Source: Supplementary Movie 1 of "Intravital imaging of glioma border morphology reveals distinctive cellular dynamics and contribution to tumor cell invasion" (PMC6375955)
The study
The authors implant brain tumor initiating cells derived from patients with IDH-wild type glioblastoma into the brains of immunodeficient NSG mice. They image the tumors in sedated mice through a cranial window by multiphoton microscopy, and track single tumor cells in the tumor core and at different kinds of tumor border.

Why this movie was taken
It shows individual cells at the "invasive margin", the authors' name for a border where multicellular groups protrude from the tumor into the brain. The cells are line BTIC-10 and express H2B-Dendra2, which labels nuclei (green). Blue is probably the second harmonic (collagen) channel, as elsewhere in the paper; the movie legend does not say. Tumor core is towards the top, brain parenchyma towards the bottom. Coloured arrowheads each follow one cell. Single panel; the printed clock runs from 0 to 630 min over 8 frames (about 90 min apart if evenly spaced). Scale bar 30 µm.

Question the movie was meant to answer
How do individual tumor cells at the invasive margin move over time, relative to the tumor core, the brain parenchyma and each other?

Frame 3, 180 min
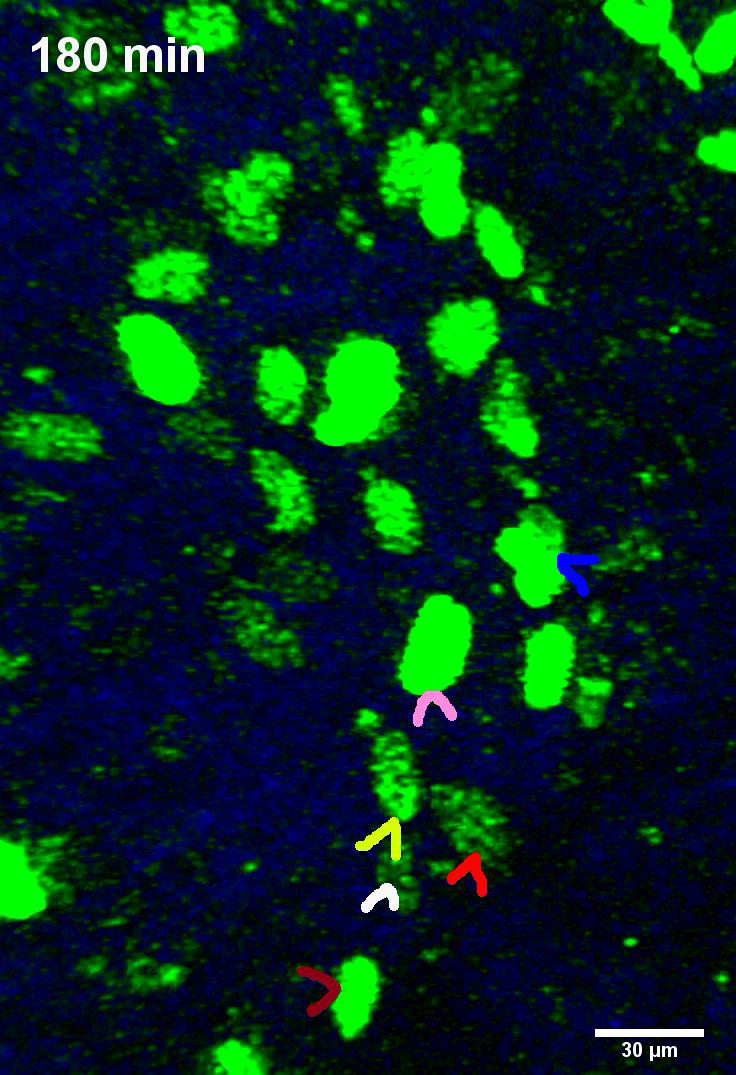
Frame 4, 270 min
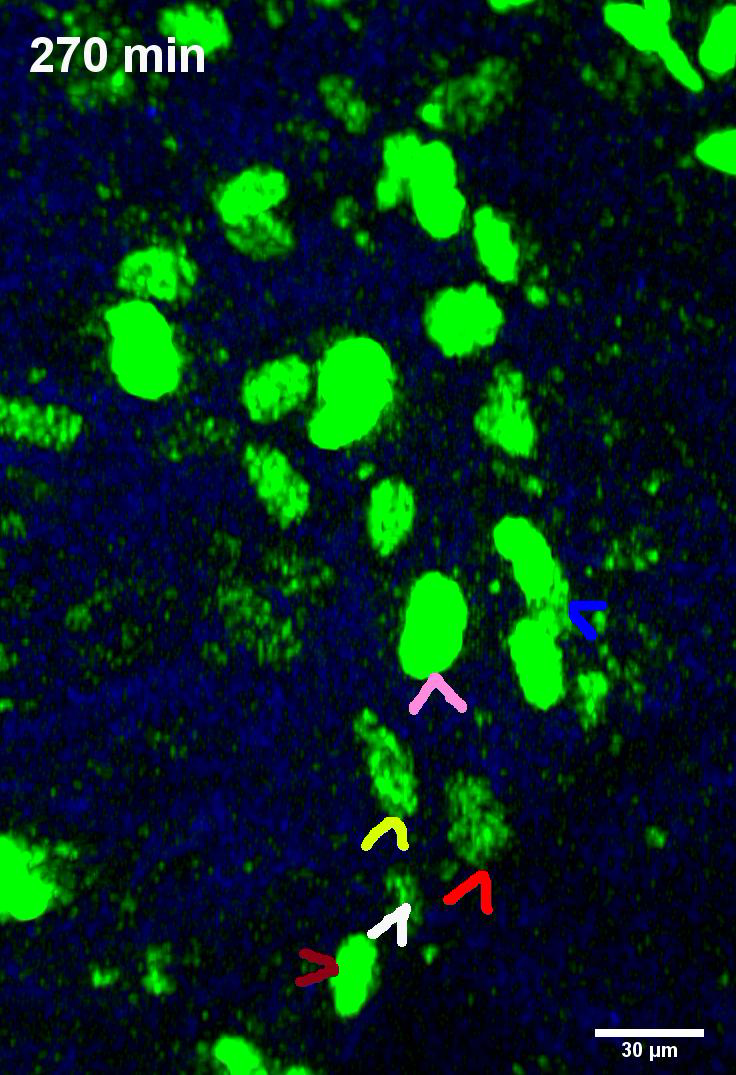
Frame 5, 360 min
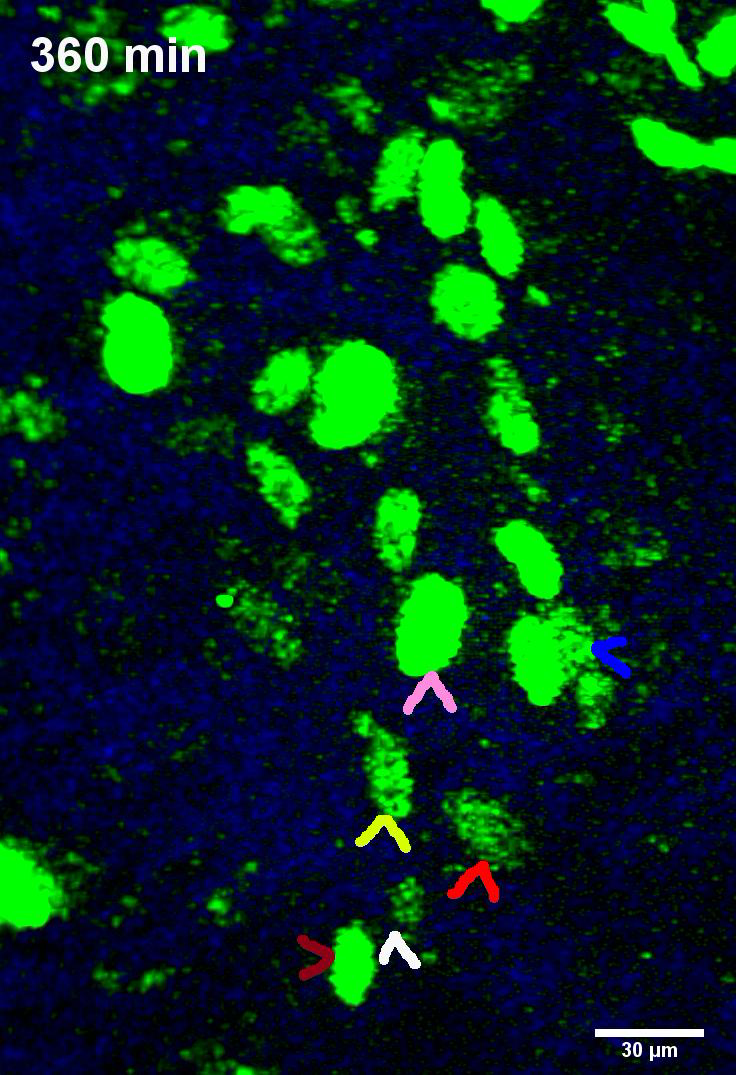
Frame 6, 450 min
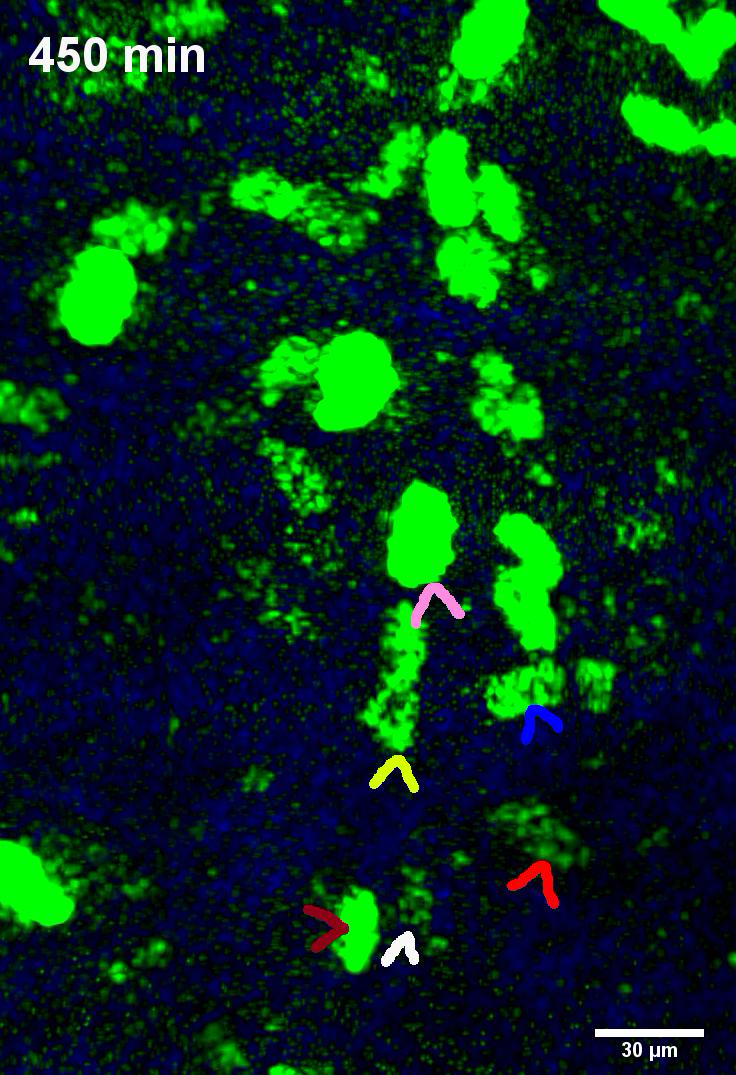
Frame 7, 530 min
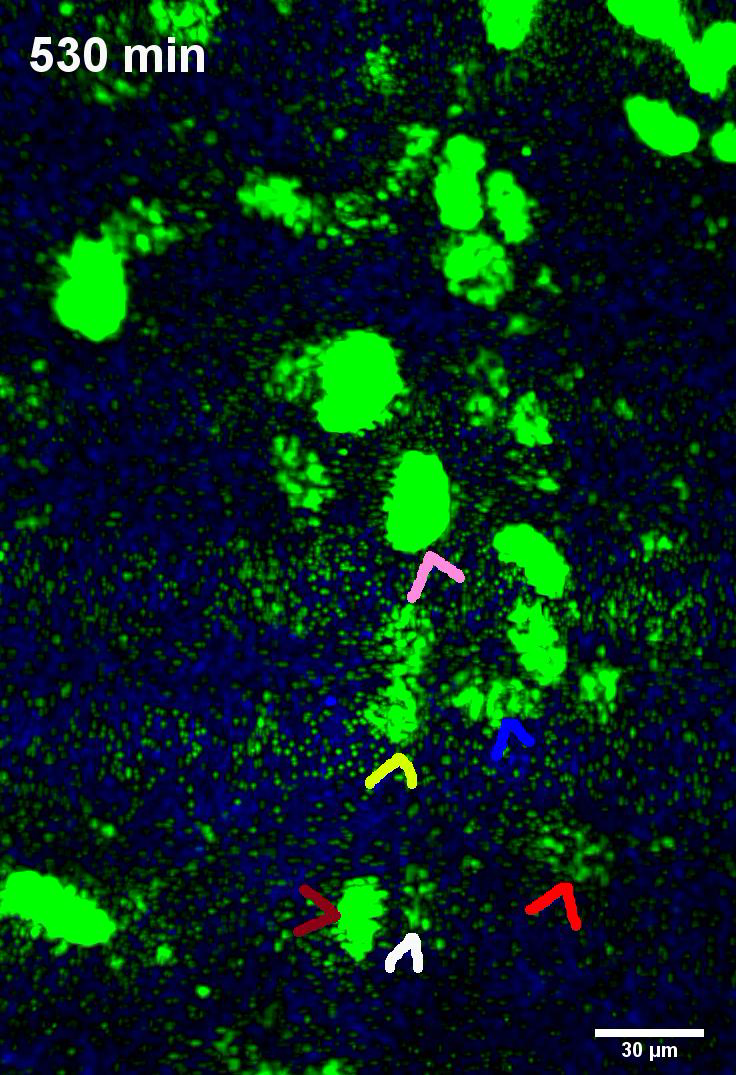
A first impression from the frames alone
Cells may exchange places: an outward step by one cell coincides with a coreward step by its neighbour. Seen: between 360 and 450 min the saturated pink-marked nucleus moves about 25 µm coreward into almost the spot held by a dimmer nucleus. That nucleus is gone, and a dim one appears about 30 µm outward, ahead of pink. The large brightness difference makes simple confusion of the two less likely. Similar pairings: white runs outward as yellow backs up about 12 µm (90-180 min), and blue comes to lie ahead of the leading bright nucleus as that one backs up about 15 µm (360-450 min). Yellow's two main coreward steps before 450 min both coincide with another nucleus arriving from the core side. Inference: in a crowded, narrow space, an advancing cell may need a neighbour to yield, so some coreward steps would be the other half of an exchange, not independent repolarization. This competes with the notes' conclusion. Alternatives are chance, passage at another depth, or tracking swaps.

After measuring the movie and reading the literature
Brain tumour cells pass each other while invading
At the edge of a human brain tumour growing in a mouse, nuclei appear to pass each other five times in one movie, and in three of the five the neighbour dropped back; the paper already reports such place-swapping, and nothing here shows that one move makes room for the other.

The first reader saw nuclei at a glioma invasive margin changing order, and proposed that a coreward step is sometimes the other half of a neighbour's advance. The test of that idea does not support it. Depth, the order of the two steps and contact between cells cannot be tested in this file.

What is seen. In one movie with 14 hand-linked nuclei, five neighbour passages occur, and in three the two nuclei step in opposite directions. In the clearest, between 360 and 450 min, the bright pink-marked nucleus moves 24.5 µm coreward, about 20 µm once a 4 µm shift of the whole field is removed. The dim nucleus behind it is no longer visible, and the yellow-marked object gains a lobe of matching brightness. Yellow's object gains 335-514k of signal over the last three frames against 636k lost, so the match is incomplete. Other nuclei do not brighten at that step. The simplest reading is that the dim nucleus passed pink. That needs a 35 µm step in 90 min, in the interval where the image changes most, and pink is saturated and could hide it.

What speaks against exchange. In two of five passages the neighbour hardly moves while blue goes by. Six of eleven coreward steps over 5 µm have no advancing partner nearby. The leading bright nucleus steps back 8 µm as blue passes, and returns 7 µm in the next frame. When white may pass yellow, pink and red retreat too. For steps over 7 µm, 4 of 7 have a partner against 1.7 expected, p about 0.05. Leaving out the two insecurely linked nuclei, dim and white, it is 1 of 7 against 0.86, p=0.60, while the same test finds a planted yielding neighbour. With seven steps, a weak effect could be missed.

Overlapping outlines during passage suggest different depths, not a single-file channel (inference).

The paper uses this movie to report that leaders become followers and vice versa, and says cells 'dynamically exchange position in the collective cell stream'. It plots leader-follower agreement and finds no clear correlation. Its other main figures and supplementary Figs S2-S6 add no timing test. Streams of glioma cells moving in opposite directions are reported in vivo (PMC9232499) and modelled with neighbour avoidance (PMC7244185). What is left is an untested cause, needing 3D tracks at shorter intervals, photoconverted single nuclei and a membrane label.

Verdict: apparent position exchange, already in the source paper; yielding is not supported here.

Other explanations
1. Causal exchange, where an advancing cell requires its neighbour to yield: about 8%. For: 3 of 5 passages opposed, and a weak excess with all tracks. Against: 2 of 5 passages without yielding, 6 of 11 coreward steps without a partner, no excess once the dim and white tracks are removed, and LB's reversal.

2. Wrong identity or depth change at 360-450 min (the dim nucleus left the imaged slab or lies under saturated pink, and another nucleus rose beside yellow): about 23%. For: drift and scene change, a 35 µm step, only 53-81% of the lost signal regained, and a sideways shift of about 5-7 µm would hide dim fully under pink. Against: at its old or drift-shifted place 18-44% of its outline should show in frame 6, yet signal there is 51-70 against 197; the new lobe matches dim in brightness.

3. Yellow stretched, no second nucleus: about 4%. Against: area +58% and signal +70% in frame 6, +42% and +54% in frame 8, with controls not brightening at frames 5-6.

4. Whole-field drift alone: excluded as the full cause; pink keeps 20 µm after correction.

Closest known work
NEAREST, opened: PMC6375955, the source. Same: position exchange and bidirectional movement at the invasive margin, from this very movie. Differs: no pairwise timing test; direction is put down to the microenvironment. What is left as new is only the untested idea that the backward step is caused by the neighbour's passage.

PMC9232499 (passages read). Same: glioma cells moving in opposite directions in aligned streams, explants and in vivo, mean speeds 5.5-9.95 µm/h. Differs: population angle statistics; no neighbour swap in the passages read.

PMC7244185 (passages read). Model in which self-propulsion plus repulsion and steering between touching cells gives streams moving in opposite directions at high density. Same: neighbour avoidance and counterflow. Differs: simulation, no paired back-steps measured.

Openings only, not read: PMC11348062 (forward cell flow in 3D collective invasion), PMC3773336 and PMC10695941 (collisions and contact inhibition on 1D tracks).

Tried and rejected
Registration: 13-17 px shift at frames 5-6, local matches unreliable there. Display-gain change: rejected by controls. Dim nucleus static under pink: unlikely, not excluded with a sideways shift. Time shuffle: p 0.03-0.20. Shuffle among cells inside each interval: p 0.05-0.20 for all intervals; only frames 5-6, p 0.16-0.80; without frames 5-6, p 0.04-0.41, all partnered steps then depending on white. Without dim: p 0.025-0.25; without dim and white: p 0.23-0.67. Planted control detected. Automatic segmentation splits saturated nuclei, so links were by hand. The red lobe partnering yellow at frames 5-6 is fading and may itself be mislinked.

